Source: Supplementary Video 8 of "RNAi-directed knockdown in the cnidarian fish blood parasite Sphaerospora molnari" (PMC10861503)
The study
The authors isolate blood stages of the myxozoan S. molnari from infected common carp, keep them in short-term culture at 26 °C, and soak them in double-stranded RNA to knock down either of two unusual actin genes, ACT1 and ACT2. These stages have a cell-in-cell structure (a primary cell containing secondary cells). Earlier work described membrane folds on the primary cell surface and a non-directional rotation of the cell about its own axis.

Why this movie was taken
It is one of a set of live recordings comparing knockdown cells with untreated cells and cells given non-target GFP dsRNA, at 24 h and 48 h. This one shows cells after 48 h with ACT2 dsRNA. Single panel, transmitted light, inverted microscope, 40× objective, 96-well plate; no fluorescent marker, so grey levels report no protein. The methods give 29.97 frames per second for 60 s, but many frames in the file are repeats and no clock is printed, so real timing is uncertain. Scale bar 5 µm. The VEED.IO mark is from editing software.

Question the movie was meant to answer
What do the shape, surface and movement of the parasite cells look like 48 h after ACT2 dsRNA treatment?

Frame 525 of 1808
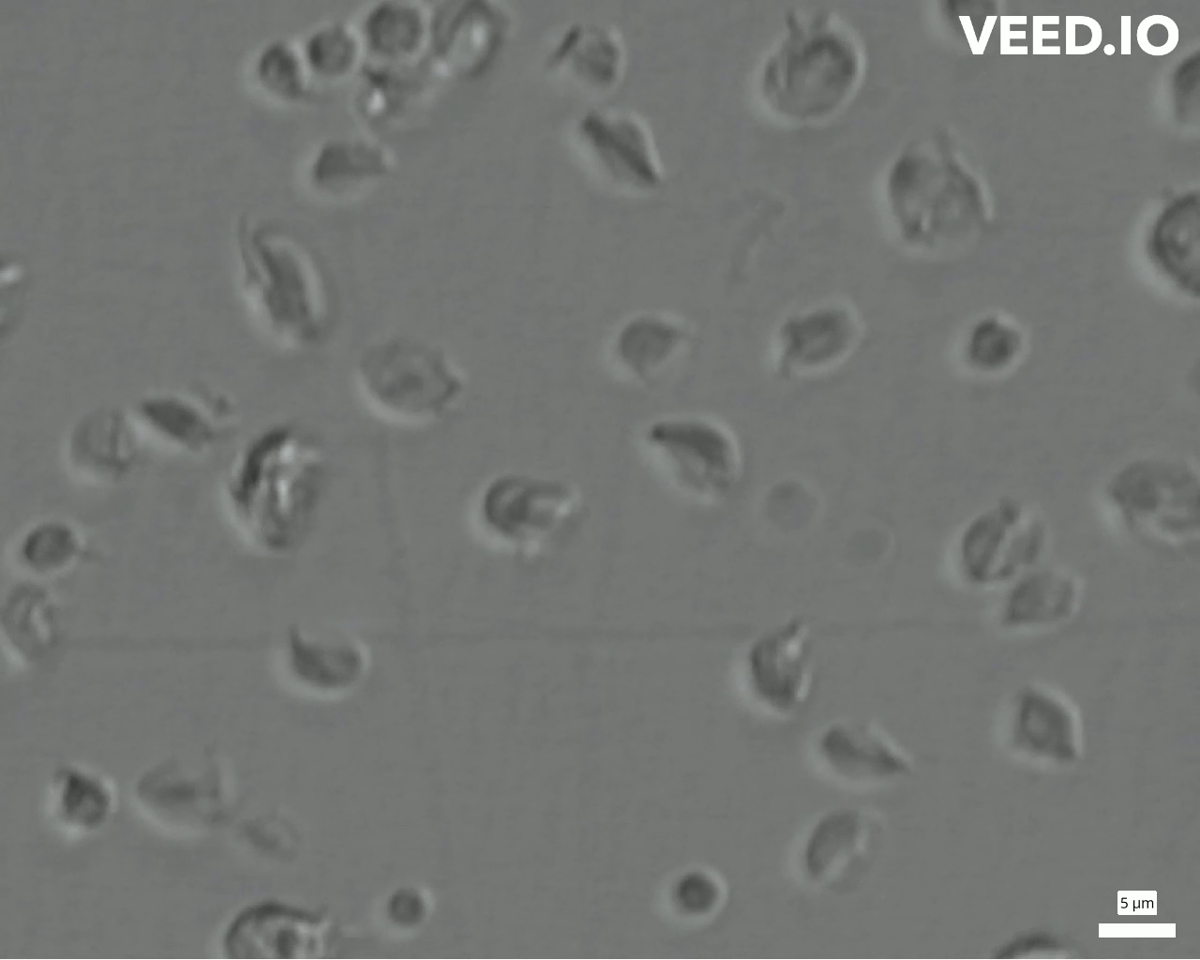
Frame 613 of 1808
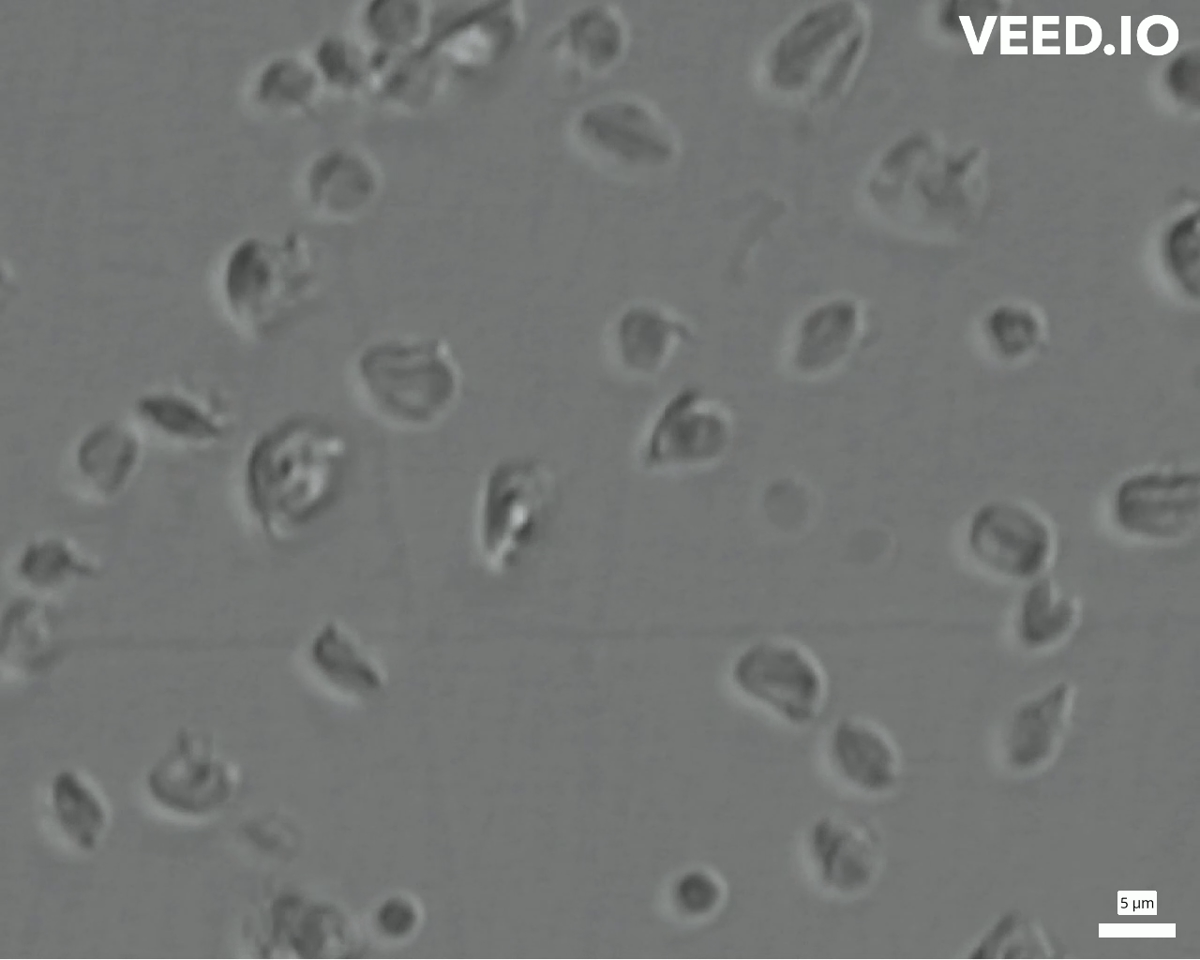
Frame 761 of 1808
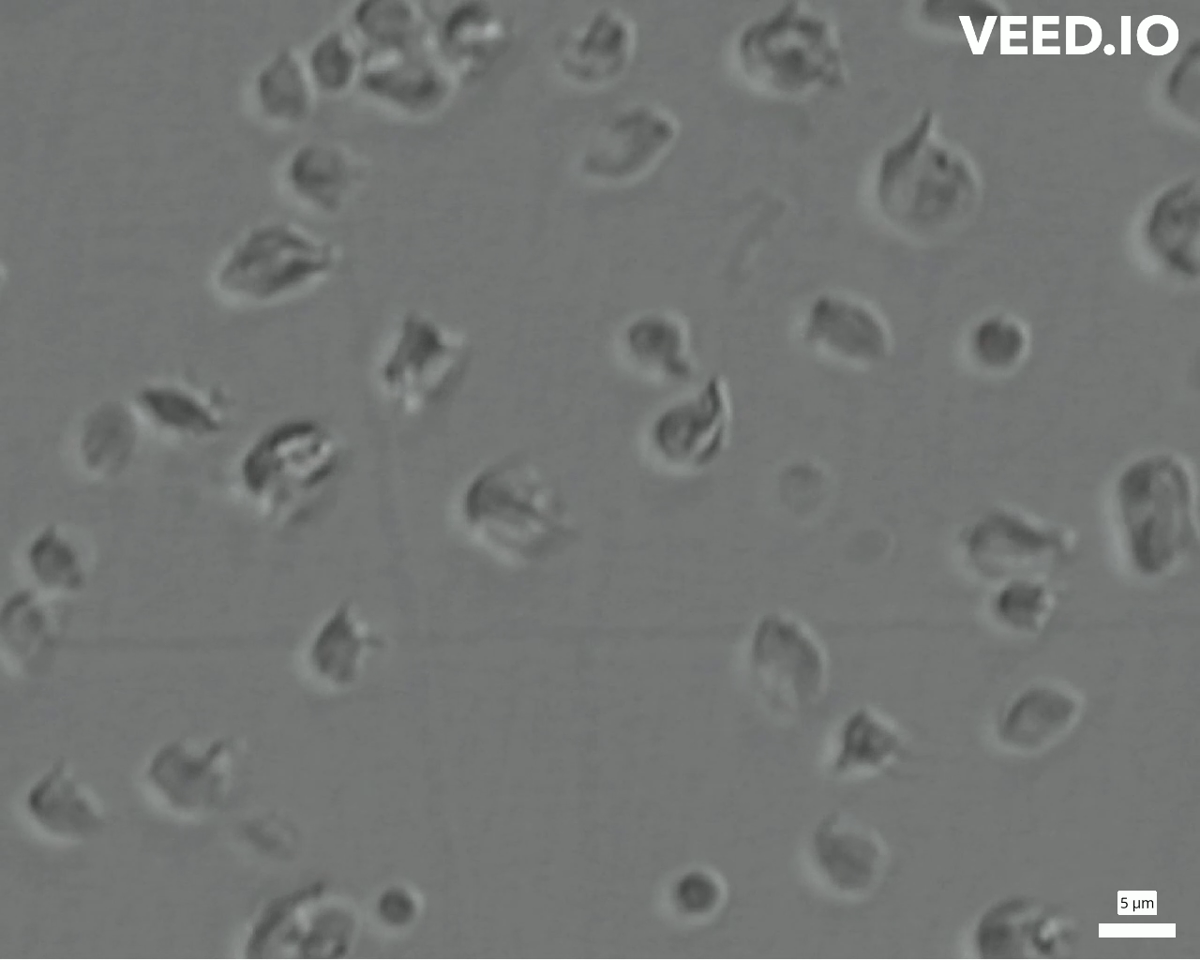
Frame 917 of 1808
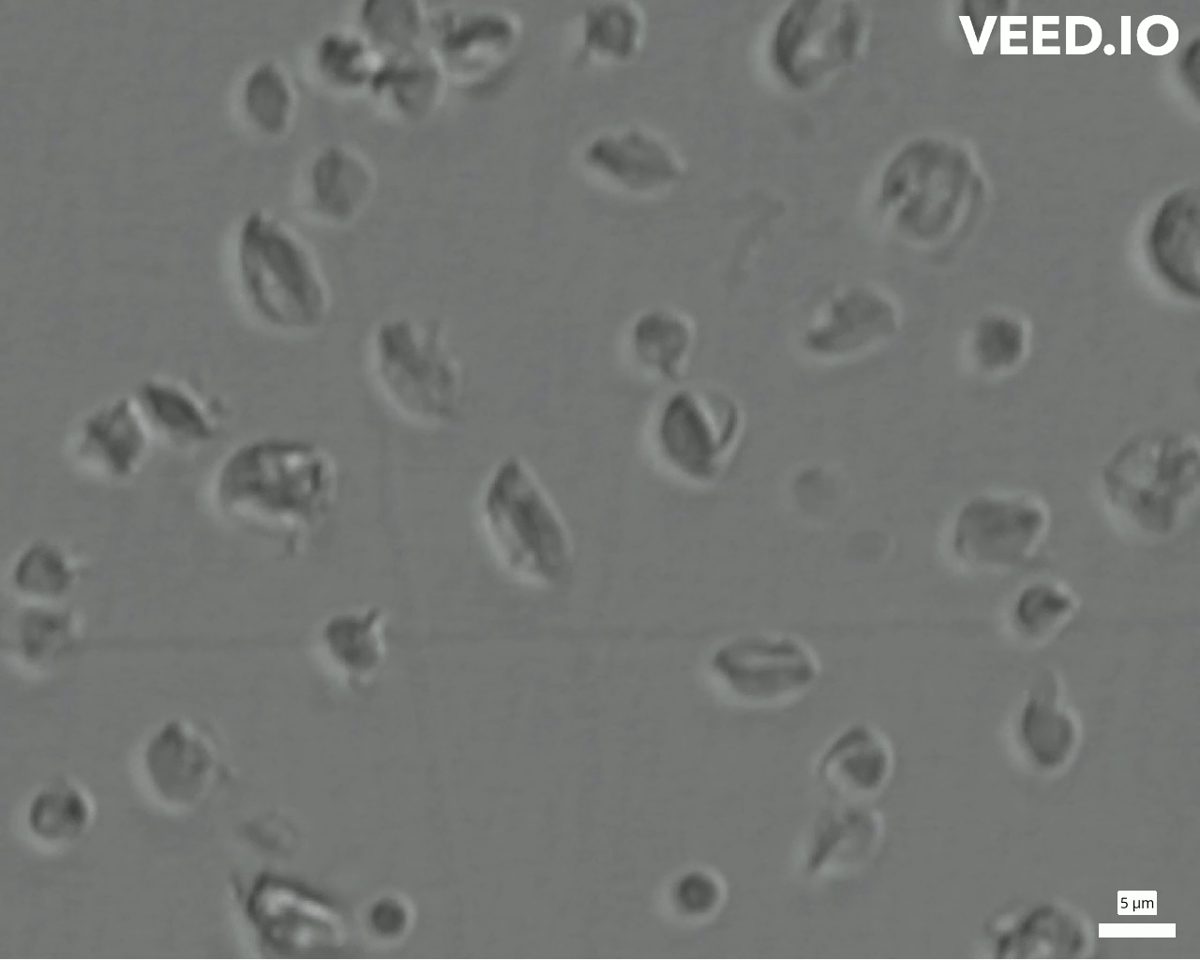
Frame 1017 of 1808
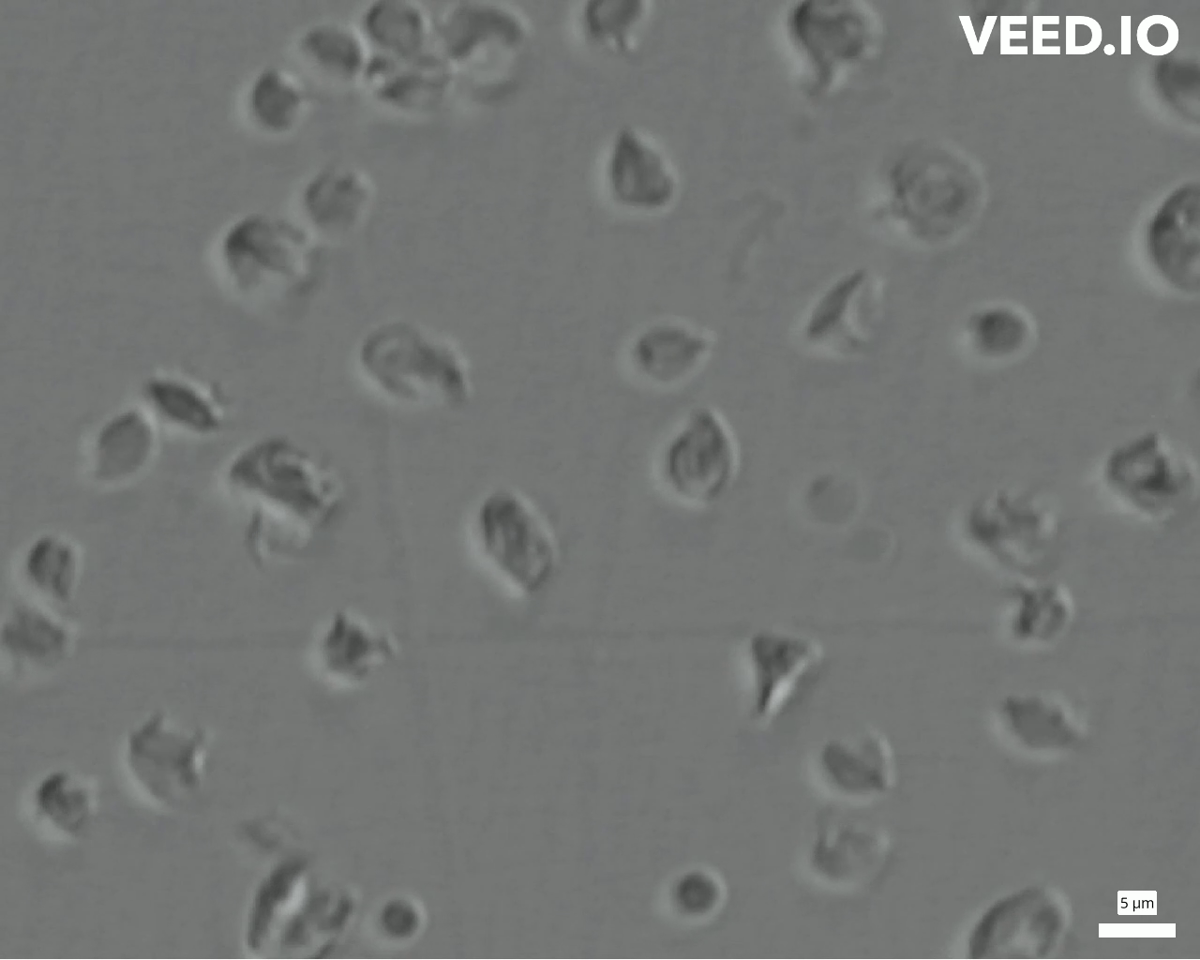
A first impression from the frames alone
Recurrent polarity: a smooth, dense, convex back opposite a frayed, fringed side. Seen: the cup-shaped cell often carries its fringe on one half while the opposite side stays smooth, around frames 413-525, 917-980, 1173-1289 and 1444-1701. The fringe faces different directions at different times. In frames 1173-1289 the dense smooth side and the frayed side keep the same facing. The central cell shows the same arrangement at frames 464, 928-980 and 1753-1757. Note 7 dropped one-sided activity after a stretch with points on several sides, but over the whole movie it keeps returning. Inference: the primary cell may have a front-and-back surface organisation that turns with the cell, or a transient polarity that repeatedly re-forms. Ruffling on one side without net travel could provide an off-centre push and so a torque. Earlier work, as cited in the notes, describes folds on several sides, so this would add to that description.

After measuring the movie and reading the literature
One-sided folds in tumbling parasites mostly do not last
At many moments one side of these tumbling fish-blood parasites looks frayed and the other smooth, but in this movie part of that is a shared viewing bias and the rest changes direction within about a second or two in most cells, so a lasting front and back is not shown, though it is not ruled out.

What cannot be tested here comes first: without a surface mark or 3D imaging, I cannot say whether a smooth side belongs to a fixed part of the cell and turns with it. The proposed torque is also untested.

The parasite's primary cell constantly throws out and reabsorbs folds. In single frames the reader is right that folds often sit on one half. I checked four of the episodes at every fourth frame. The cup-shaped cell keeps its fringe above and a smooth edge below through about 409-517 and 917-981, which favours the reader. In its third episode, 1173-1289, the smooth dense back itself sprouts folds twice. The large central cell's rough parts change place within 925-981.

Both episodes that held face the upper right, and so does the average of every track in this movie: 26 of 26, from about 20 cells. One immobile, smooth, round body shows the same bias almost perfectly. Oblique light or tilt is the simplest cause; that is inference.

After subtracting each track's mean, one-sidedness exceeds shuffled profiles in 24 of 26 tracks, by a modest 1.23 times. Its direction fades: tracks with correlation above 0.2 number 13 of 26 at 20 frames, 9 at 24, 4 at 32 and 1 at 48. An artificial lasting sector of moderate strength would have been seen at 48 frames in 21 of 26, a weak one in only 3. At the stated frame rate, 48 frames is 1.6 s; published fold life is 0.5-1 s. So direction is lost within a second or two in most tracks, not strictly within one fold.

The other movies are mixed. ACT2 24 h agrees (0 of 19 above 0.2 at 48 frames). GFP 48 h does not fully: 4 of 14 tracks are still above 0.2, and 5 of 14 above 0.3 at 32 frames; its timing is uncertain. Since the control shows the effect as much, it is not due to ACT2 knockdown. Untreated and ACT1 48 h cells were not measured.

The dense side is not generally opposite the folds: the rough side leans toward the darker side in 26 of 26. My measure agrees with eye labels on 20 chosen crops (p = 0.0006), but noisily.

The 2016 paper already describes folds reabsorbed and re-formed elsewhere without a leading edge. The source paper pictures folds gathered on one side and suggests polarity without data. Ordinary tumbling fits best (about 70%); a transient or hidden body-fixed polarity remains possible.

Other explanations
1. Transient polarity outlasting one fold (about 15%). FOR: cup cell 409-517 and 917-981; GFP tracks (5 of 14 above 0.3 at 32 frames). AGAINST: 25 of 26 main and 19 of 19 ACT2 24 h tracks below 0.2 at 48; both cup-cell episodes face the favoured direction; GFP timing uncertain (2132 frames against 1808).
2. Body-fixed front and back hidden by 3D tumbling (about 12%). FOR: clustering above shuffle; source Fig. 1a,b. AGAINST: folds on the smooth back at 1201-1217 and 1245-1261; removing estimated in-plane rotation barely lengthened memory (0.10 to 0.12 at 24 frames). That estimate was weak (correlation 0.12) and blind to out-of-plane turning, so this rival is not properly tested.
3. Optical artefact only (about 3%). FOR: common direction. AGAINST: folds below the cup cell at 1277-1289; agreement with eye labels.
4. ACT2 knockdown effect (<2%). AGAINST: one-sidedness in 13 of 14 GFP tracks; ACT2 mRNA near control at 48 h (Fig. 3b).

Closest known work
PMC5159882 (opened) is nearest: the 2016 account of this motility. Same: folds emerge, are reabsorbed in 0.5-1 s, and new folds arise in another area; no net travel; no leading or trailing edge. Differs: it says folds form on different sides at once and measures no direction memory. Left as new: only the measured decay of fold direction and the modest excess clustering, which fit that account.
PMC10861503 (source, opened): proposes polarity without data.
PMC3292617 (opened), Ceratomyxa puntazzi: F-actin and filopodia at one end with directed movement. Differs: lasting polarity, other species and stage.
PMC6843538 (Ceratonova shasta): search entry only, not opened.

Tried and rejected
First segmentation cut fringes off; replaced. Raw direction looked persistent (plateau about 0.3-0.5); this was the shared bias. In-plane derotation was uninformative. Untreated 48 h failed. The 2nd and 3rd angular harmonics decay about as fast as the first, so no slower one-sided mode. My earlier wording 'within the lifetime of one fold' was too strong and is withdrawn after per-track counts. '26 cells' is corrected to 26 tracks of about 20 cells.

